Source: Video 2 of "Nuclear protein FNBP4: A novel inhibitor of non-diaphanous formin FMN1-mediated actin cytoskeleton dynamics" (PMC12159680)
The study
The authors mix purified proteins in vitro to ask whether and how FNBP4 affects what FMN1, a non-diaphanous formin, does to actin. They compare actin alone with actin plus FMN1 fragments, FNBP4 fragments, or both.

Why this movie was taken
It is the condition with 50 nM FH1-FH2 FMN1 (C-terminal mouse fragment, amino acids 870-1466) and no FNBP4, to be compared with actin only and with FNBP4 added. There are no cells. Rabbit muscle actin monomers (2 µM before dilution) were mixed with the fragment, rhodamine-phalloidin was added (it labels filamentous actin, shown white on black), and after 30 s the mix was diluted in TIRF buffer and imaged on poly-L-lysine-coated glass by TIRF microscopy, which shows only a thin layer near the glass. Single panel; one image every 10 s for 10 min (61 images); printed clock 00:00 to 10:00, which does not start at the moment of mixing. Scale bar 10 µm.

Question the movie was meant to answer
What happens to the number, length and arrangement of labelled actin structures over 10 min when this FMN1 fragment is present?

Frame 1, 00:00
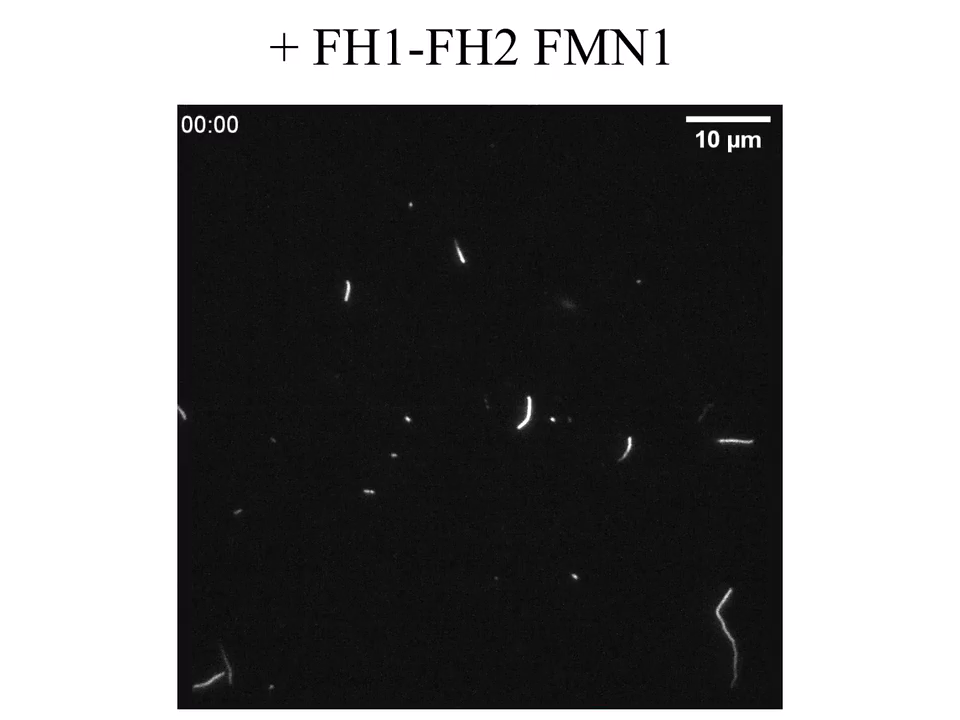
The system is purified actin plus the C-terminal half of FMN1, with no cells and no other regulators. Actin monomers rarely form a stable nucleus alone, but once one exists it elongates, fastest at its barbed end. In formins generally, the FH2 domains pair into a ring that stabilises nuclei and stays on the growing barbed end, while FH1 recruits profilin-actin; no profilin is listed here, so FH2 probably does most of the work. Phalloidin marks only polymerised actin, and also stabilises it and favours nucleation, so the fragment's own contribution must be judged against the actin-only movie. This movie sets the baseline FMN1 activity that FNBP4 might alter.

Polymerisation has already begun before the clock starts: roughly twenty sparse structures lie near the glass, from near-diffraction-limited specks, probably very short filaments, through rods of about 2–4 µm to one kinked filament of some 12 µm. Some short rods are much brighter than that long, thin filament, so they may contain several filaments side by side, although closer contact with the glass or uneven phalloidin labelling could also explain it. Faint, blurred pieces are probably only partly within the TIRF layer. One frame cannot separate filaments nucleated here from those that landed from solution.

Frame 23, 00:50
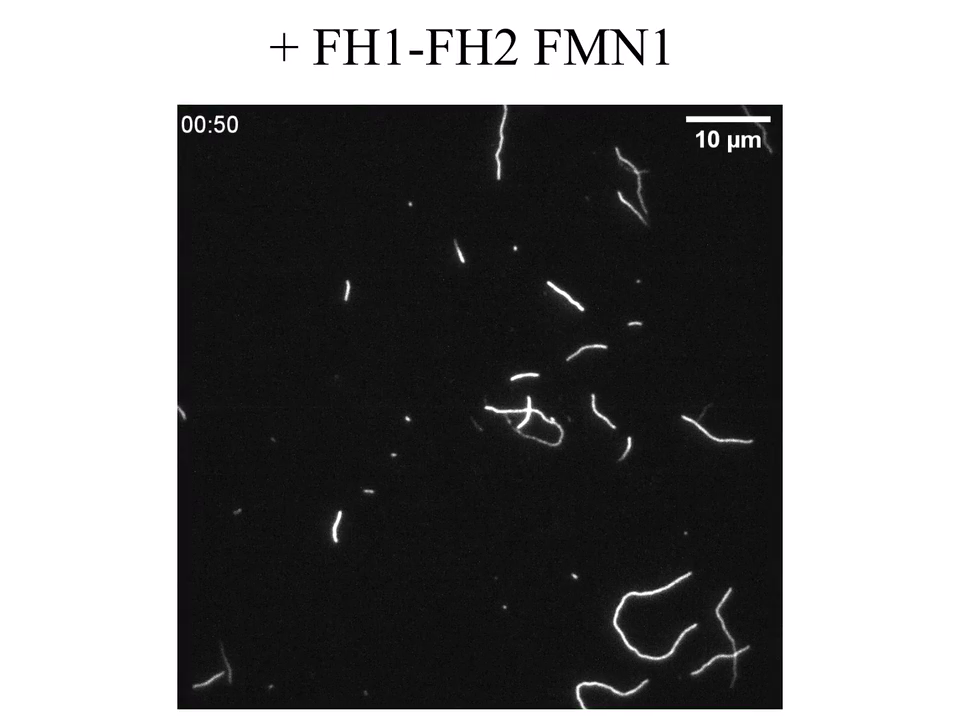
The glass is mainly collecting filaments that had already polymerised in solution; little elongation shows here. Rods several micrometres long bind within single 10 s steps, and the faint blur in the upper half at 00:00 becomes a sharp rod by 00:10, as expected for a filament settling onto poly-lysine. The large curved filament at lower right starts as a short segment at 00:20 and reaches about 25 µm by 00:50. That is roughly 0.8 µm/s, or nearly 300 subunits/s, far beyond what a barbed end could add from at most 2 µM actin, so the filament is probably being laid down along its length.

Most of the original rods and specks keep their length and position, so growth of bound filaments is at best slow. In the centre, a bright rod continues into a much dimmer loop, perhaps because several filaments lie together in the rod, although uneven contact with the glass remains possible. Filament number here therefore reports capture as well as nucleation.

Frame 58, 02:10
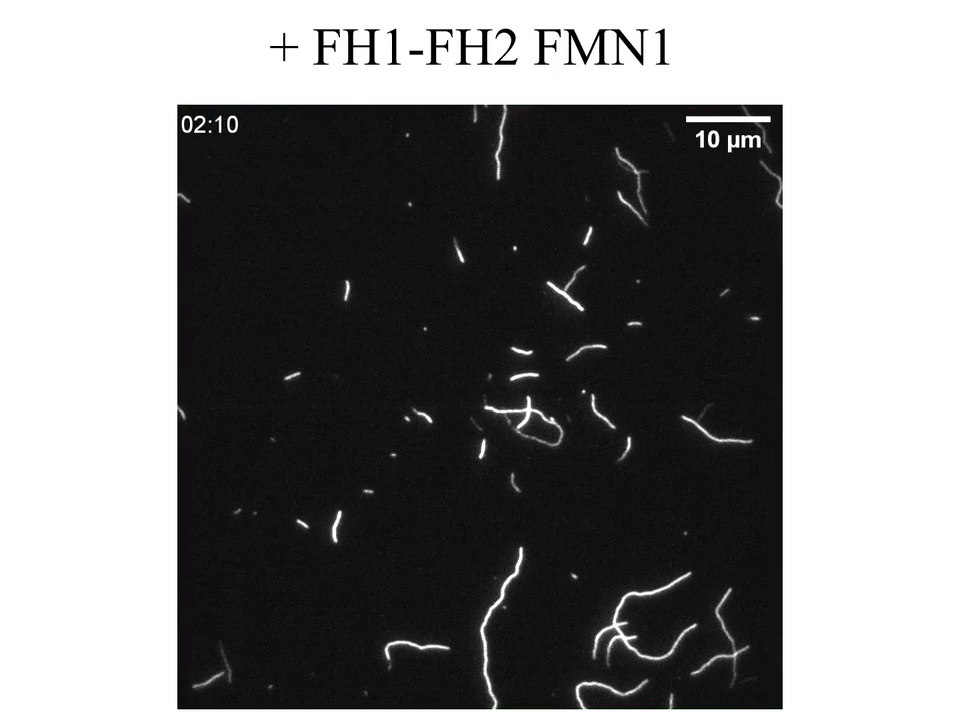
Filaments made in solution keep accumulating on the glass, while those already bound neither lengthen nor shorten measurably. About twenty new filaments and specks bind over 80 s, including a hooked one of about 9 µm that arrives complete within one 10 s step at 01:00. The longest newcomer, at the bottom, is a stub at 01:30, gains roughly 10 µm by 01:40 and 7 µm by 01:50, then stops. Barbed-end growth could not reach that speed, so its free length is probably binding to the poly-lysine until its tip is down.

The stable lengths suggest that dilution left little monomer for growth, with phalloidin preventing disassembly. A slowly elongating formin-bound end is still possible.

The T-shaped contact and the crossings over the large curve appear as further filaments land; with no Arp2/3 present, they are probably overlaps. No bound filaments are seen zipping together, so any bundles among the bright rods probably formed before landing.

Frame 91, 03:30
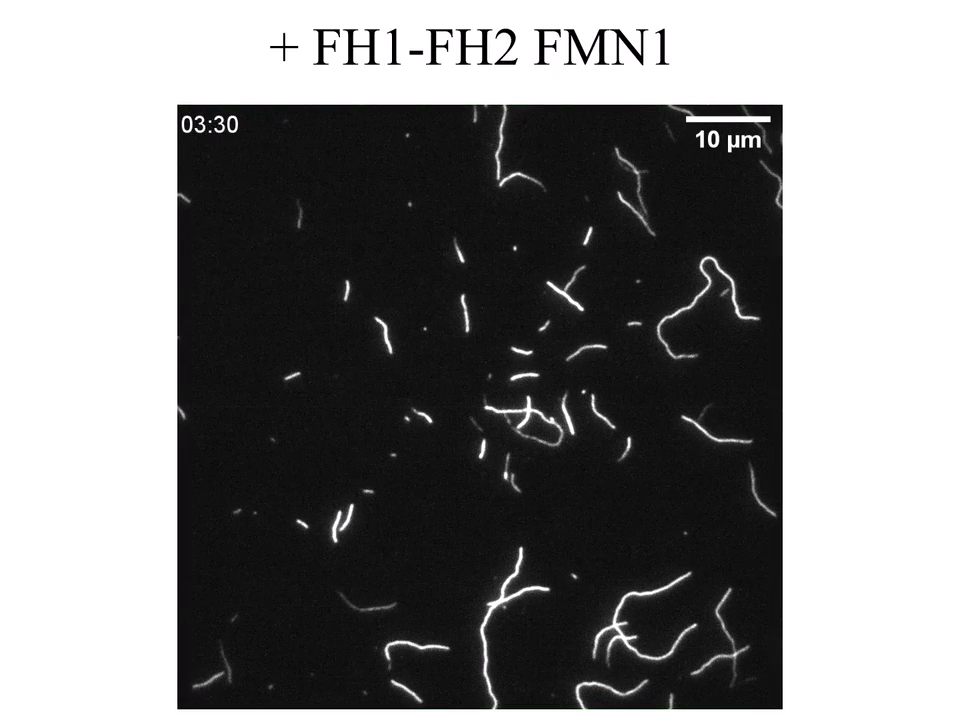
Filaments from solution are still being captured, and one newcomer now gives the clearest case for it. The filament of about 27 µm with a hairpin bend, on the right, first binds as a speck at 02:10, and about 6 µm of it is down by 02:20. By 02:30 a second, separate segment had bound, and by 02:50 the stretch between them was down too. Tip growth alone would not fill in the middle last, so a flexible, already formed filament is probably settling at several points; two filaments joining is less likely.

About a dozen others bind. Several bright rods appear partly at 03:00 or 03:10, reach 4–5 µm within 10–20 s, then stop, consistent with landing end first. They are bright on arrival, so any bundling probably preceded capture, and a rod landing beside another at lower left stays separate.

Most older filaments keep their length. One near the top right gains about 1.4 µm, but all in one step between 03:10 and 03:20, and its tip is static before and after. That is about 50 subunits/s; bare barbed ends add roughly 9 subunits/s at 1 µM actin (PMC4375888), so a loose end settling, or a short piece landing at the tip, fits better than growth. FMN1's contribution to elongation therefore remains unresolved.

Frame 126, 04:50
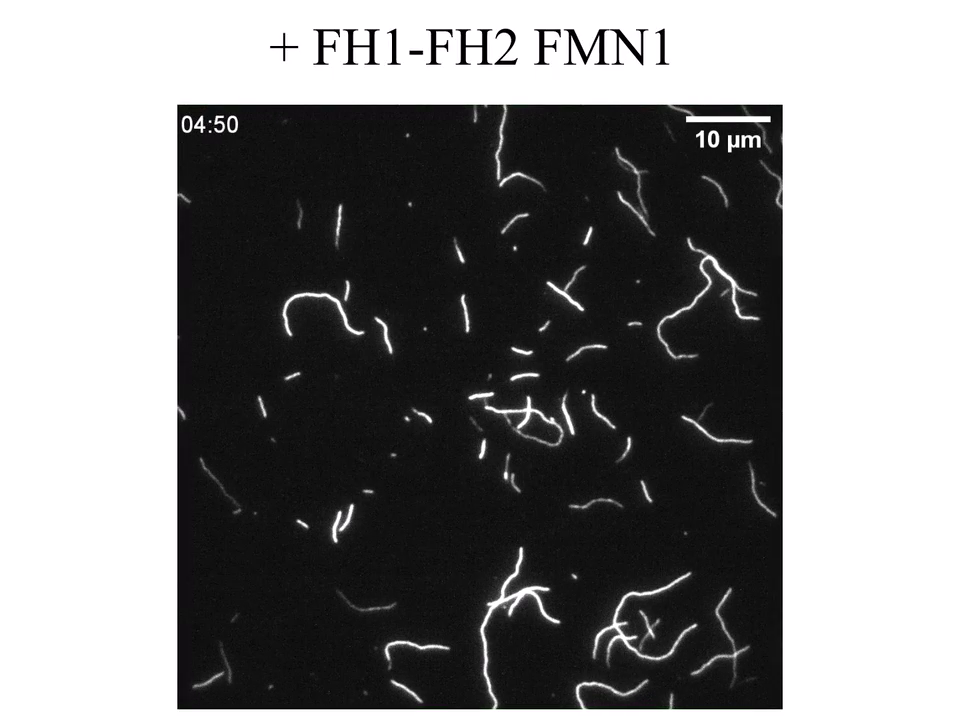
FMN1-containing actin solution is still supplying ready-made filaments, and the poly-lysine captures about a dozen more in 80 s, with no clear slowing of supply. The arched filament at upper left is only a speck at 04:00, has about 10 µm down by 04:10 and its last limb, about 4 µm, by 04:20. The thin wavy filament below centre gains about 4 µm at one end between 04:20 and 04:30, then stops. Both bursts are too fast for barbed-end growth and fit settling. Neighbouring bound filaments show no measurable elongation.

The X inside the large curve forms from separate arrivals, one by 03:50 and the other by 04:10, supporting overlap over branching. Another newcomer settles on the hairpin filament by 04:20. It follows one limb for about 5 µm, where the phalloidin signal rises about 1.5-fold, then diverges, and its free end is down by 04:30. A simple crossing would overlap only briefly, so side-by-side association, perhaps FMN1-mediated bundling as some formins can do, is possible; a chance parallel landing is not excluded, and the two do not draw together further. Filament crowding is still explained mostly by capture, and FMN1's share needs the actin-only comparison.

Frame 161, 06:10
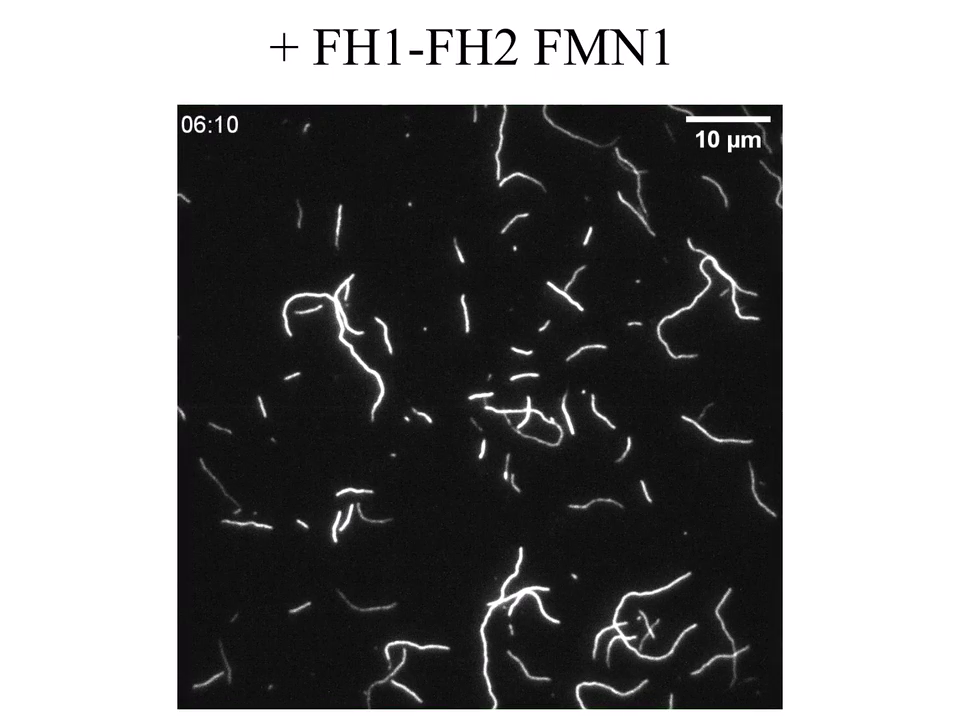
FMN1-containing actin solution is still delivering preformed filaments to the glass, about a dozen more in 80 s. The clearest runs across the arched filament at upper left. Only its upper few micrometres are bound at 05:40, roughly 13 µm more is down by 05:50, and its last 3 µm by 06:00, making about 19 µm. Even that slower final stretch, about 0.3 µm/s or 100 subunits/s, exceeds what barbed-end growth could plausibly add from this diluted actin, so the filament is probably settling progressively from its first contact.

Near the paired rods at lower left, a short piece bound since 00:00 becomes one end of a rod of about 4.5 µm in the single step to 05:00, which then stays constant. A filament landing over or against it is likelier than growth; end-to-end annealing remains possible. Older filaments otherwise show no measurable lengthening or shortening.

The long newcomer follows the arch's right limb for about 5 µm, where the phalloidin signal doubles, then diverges. Such parallel contact is what FMN1 crosslinking might favour, but it is complete within one or two steps and does not extend afterwards, so a chance parallel landing cannot be excluded. The growing clusters therefore show accumulation, not demonstrated branching or bundling on the glass.

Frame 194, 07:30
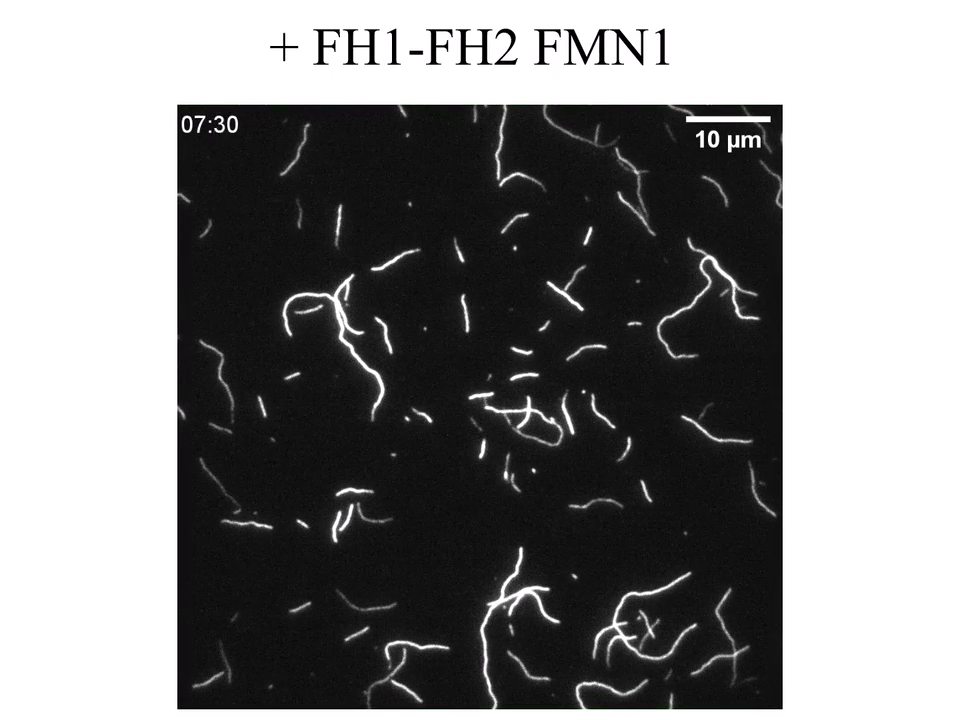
The pool of FMN1-nucleated or spontaneously formed filaments in solution is still feeding the glass, but more slowly: roughly eight pieces bind in 80 s, against about twenty early on, adding about 40 µm of filament instead of the 70–80 µm of earlier intervals, and none clearly arrives in the last 30 s. Most of the glass is still bare, so depletion of nearby filaments is a likelier cause than lack of binding sites, though counts this small could simply vary by chance.

The new arrivals again behave as ready-made filaments. A speck near the upper left becomes a 6–7 µm filament between 06:10 and 06:20, then stops. A brighter one of about 6 µm lands complete beside the arch by 06:30. The wavy filament at far left has about 8 µm down at 06:40 and another 3 µm by 06:50, too fast for barbed-end growth from dilute actin.

The bright and dim newcomers keep that difference after landing, consistent with bundling before capture, although uneven labelling remains possible. Older filaments neither lengthen, shorten nor rearrange, so FMN1 shows no detectable elongation or bundling activity on the glass.

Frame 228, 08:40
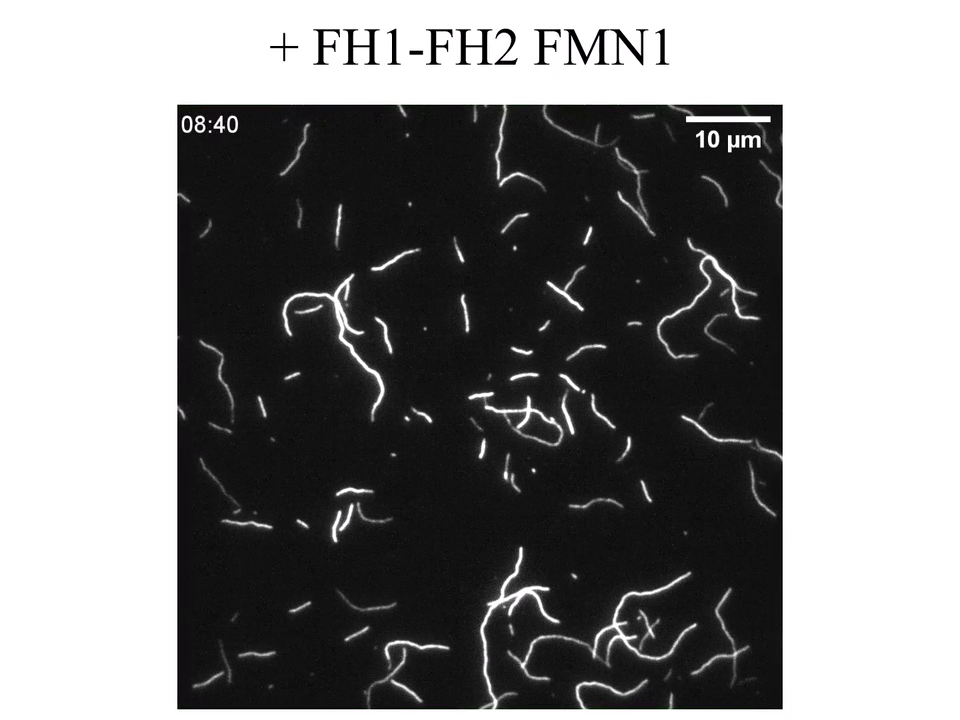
FMN1-containing actin solution is still supplying ready-made filaments, and the poly-lysine captures about seven more in 70 s. That is close to the previous pace, so the supply is reduced from the early minutes but not exhausted.

The largest newcomer, an arc of roughly 12–14 µm, settles between the large lower-right curve and a shorter filament beside it within the single step from 08:00 to 08:10, then stays constant. The faint hooked filament beside the hairpin has about 5 µm down at 08:00, and its remaining limb, 2–3 µm, by 08:10. Both are too fast for barbed-end growth from dilute actin.

One older filament on the right seems to lengthen at its end. A faint stub of 1–2 µm lies there from 07:40, and by 08:00 a brighter filament of at least 4 µm has bound over it. The jump is too fast for growth, and the small fork at the join suggests a second filament landed over the tip. End-to-end annealing remains possible. Other bound filaments keep their length and arrangement, so FMN1 still shows no measurable elongation or bundling on the glass.

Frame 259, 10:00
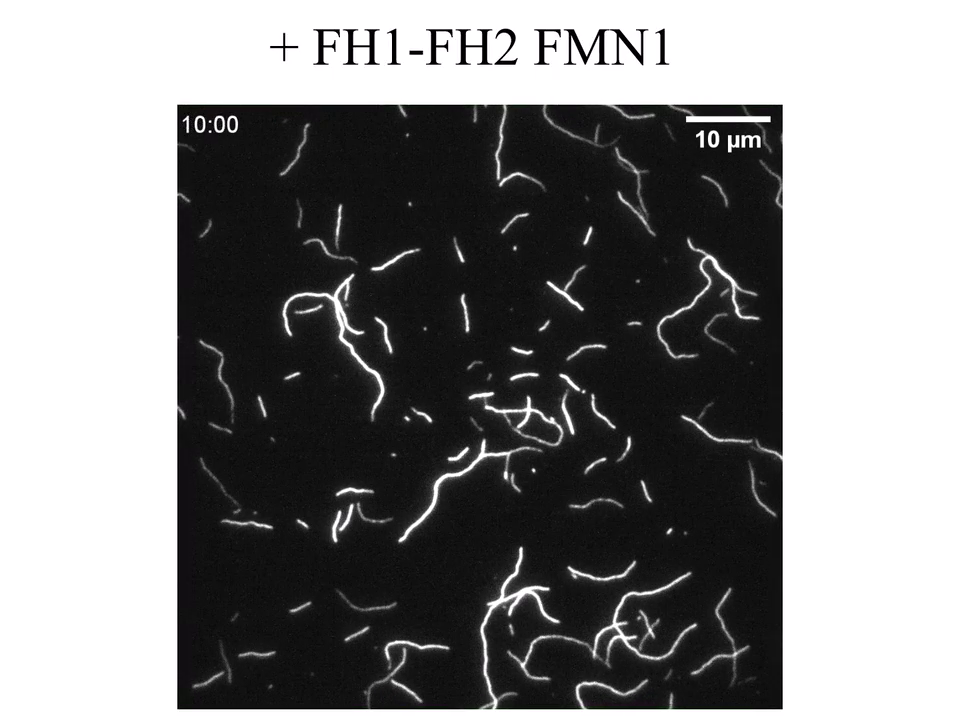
The solution still supplies preformed filaments at the end, with about eight more pieces binding in 80 s, so the supply is not exhausted. The largest, below the central cluster, has about 10 µm down at 09:30 and gains another 11–12 µm by 09:40, then stops. At over 1 µm/s, it is being laid down rather than growing at its barbed end.

Its apparent branch is a rod already bound at 08:40, which the newcomer settled across. Its thick part continues into a dimmer tail, as if one filament protrudes from a bundle formed in solution, though uneven contact remains possible. A short rod that lands beside it by 10:00 stays separate.

Almost all older filaments keep their length. The piece at the top edge that had just landed at 08:40 goes from about 2 to 5 µm by 09:00 and then stops; at roughly 50 subunits/s, this too fits a landing filament better than growth. Over 10 min, filaments become more numerous and overlap more, mainly through capture. Any FMN1 effect on nucleation or bundling probably arose before landing, and needs the actin-only comparison.

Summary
Actin monomers nucleate and polymerise in solution with FMN1's FH1-FH2 fragment, which in formins generally stabilises nuclei and stays at barbed ends. Phalloidin labels and stabilises the filaments, and poly-lysine captures them. At 00:00 about twenty structures are bound, mostly specks and rods of 2–4 µm, so polymerisation predates the clock. Capture is fastest in the first 50 s, then adds a steady 70–80 µm of filament per 80 s until 06:10. Many filaments bind in one step or within 10–30 s. The hairpin filament touches down at two separate places before the stretch between them binds (02:10–02:50), as expected for a preformed filament. By 04:50 filaments cross and form clusters. Arrivals slow after 06:10, probably because nearby filaments are depleted, but continue to 10:00. Isolated bound filaments neither lengthen, shorten nor move measurably (average change under about 0.2 subunits/s), so dilution probably left little monomer while phalloidin blocked disassembly. The glass therefore mainly records what the solution made.

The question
The movie shows clearly that bound structures increase in number, to roughly four times the starting count, and that their total length increases more than tenfold, from about 45 to 575 µm (00:00, 10:00). The longest filament rises from about 13 µm to about 27 µm, but by arrival and settling rather than measurable growth of bound filaments. The arrangement changes from isolated pieces to crossings and local clusters, with much of the glass still bare. Branching or zippering is not demonstrated, although two newcomers came to lie along older filaments for about 5 µm (04:20, 05:50).

This movie alone cannot assign a share to FMN1. In the paper's actin-only movie, filaments also arrive ready-made, but only about 45 structures totalling about 140 µm are bound at 10:00, the longest near 10 µm. FH2 alone gives about 125 structures and 600 µm, so FH1 is not needed here, and WW1-WW2 FNBP4 added to FH1-FH2 brings the total down to about 160 µm. This fits FMN1 making more and longer filaments before capture, but each is one field, and capture cannot separate nucleation from elongation.

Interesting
First, bright rods coexist with thin, dim filaments, and some bright stretches continue into dim ones (central loop; the large newcomer at 10:00). FMN1 may have bundled filaments before landing, but the actin-only movie also contains similarly bright short rods, and rhodamine-phalloidin can label unevenly (PMC12305204), so confidence is low. The two parallel landings are a better hint, with the label rising 1.5-fold and twofold where filaments lie together. Calibrating intensity against single filaments, electron microscopy and low-speed sedimentation with and without FMN1 would test it.

Second, labelled bound ends look static. Monomer depletion is likely, but FMN1 without profilin might also slow barbed ends, as particular formins do by 5–95% (PMC6056239), the glass might hinder them, and growth after dilution might escape labelling if little free phalloidin remains. Confidence in the stasis is high, in any cause low. Adding fresh, differently labelled monomer, with and without profilin or FMN1, would separate these.

Third, new pieces repeatedly meet existing tips. The rod at the right gains about 5 µm at one end by 00:10; at the other, a faint stub (07:40) is followed by a brighter filament (08:00). A short piece at lower left, bound since 00:00, becomes the end of a rod at 05:00. This could be annealing, but overlap or further settling is likelier; confidence is low. Mixing filaments in two colours would distinguish true joins.

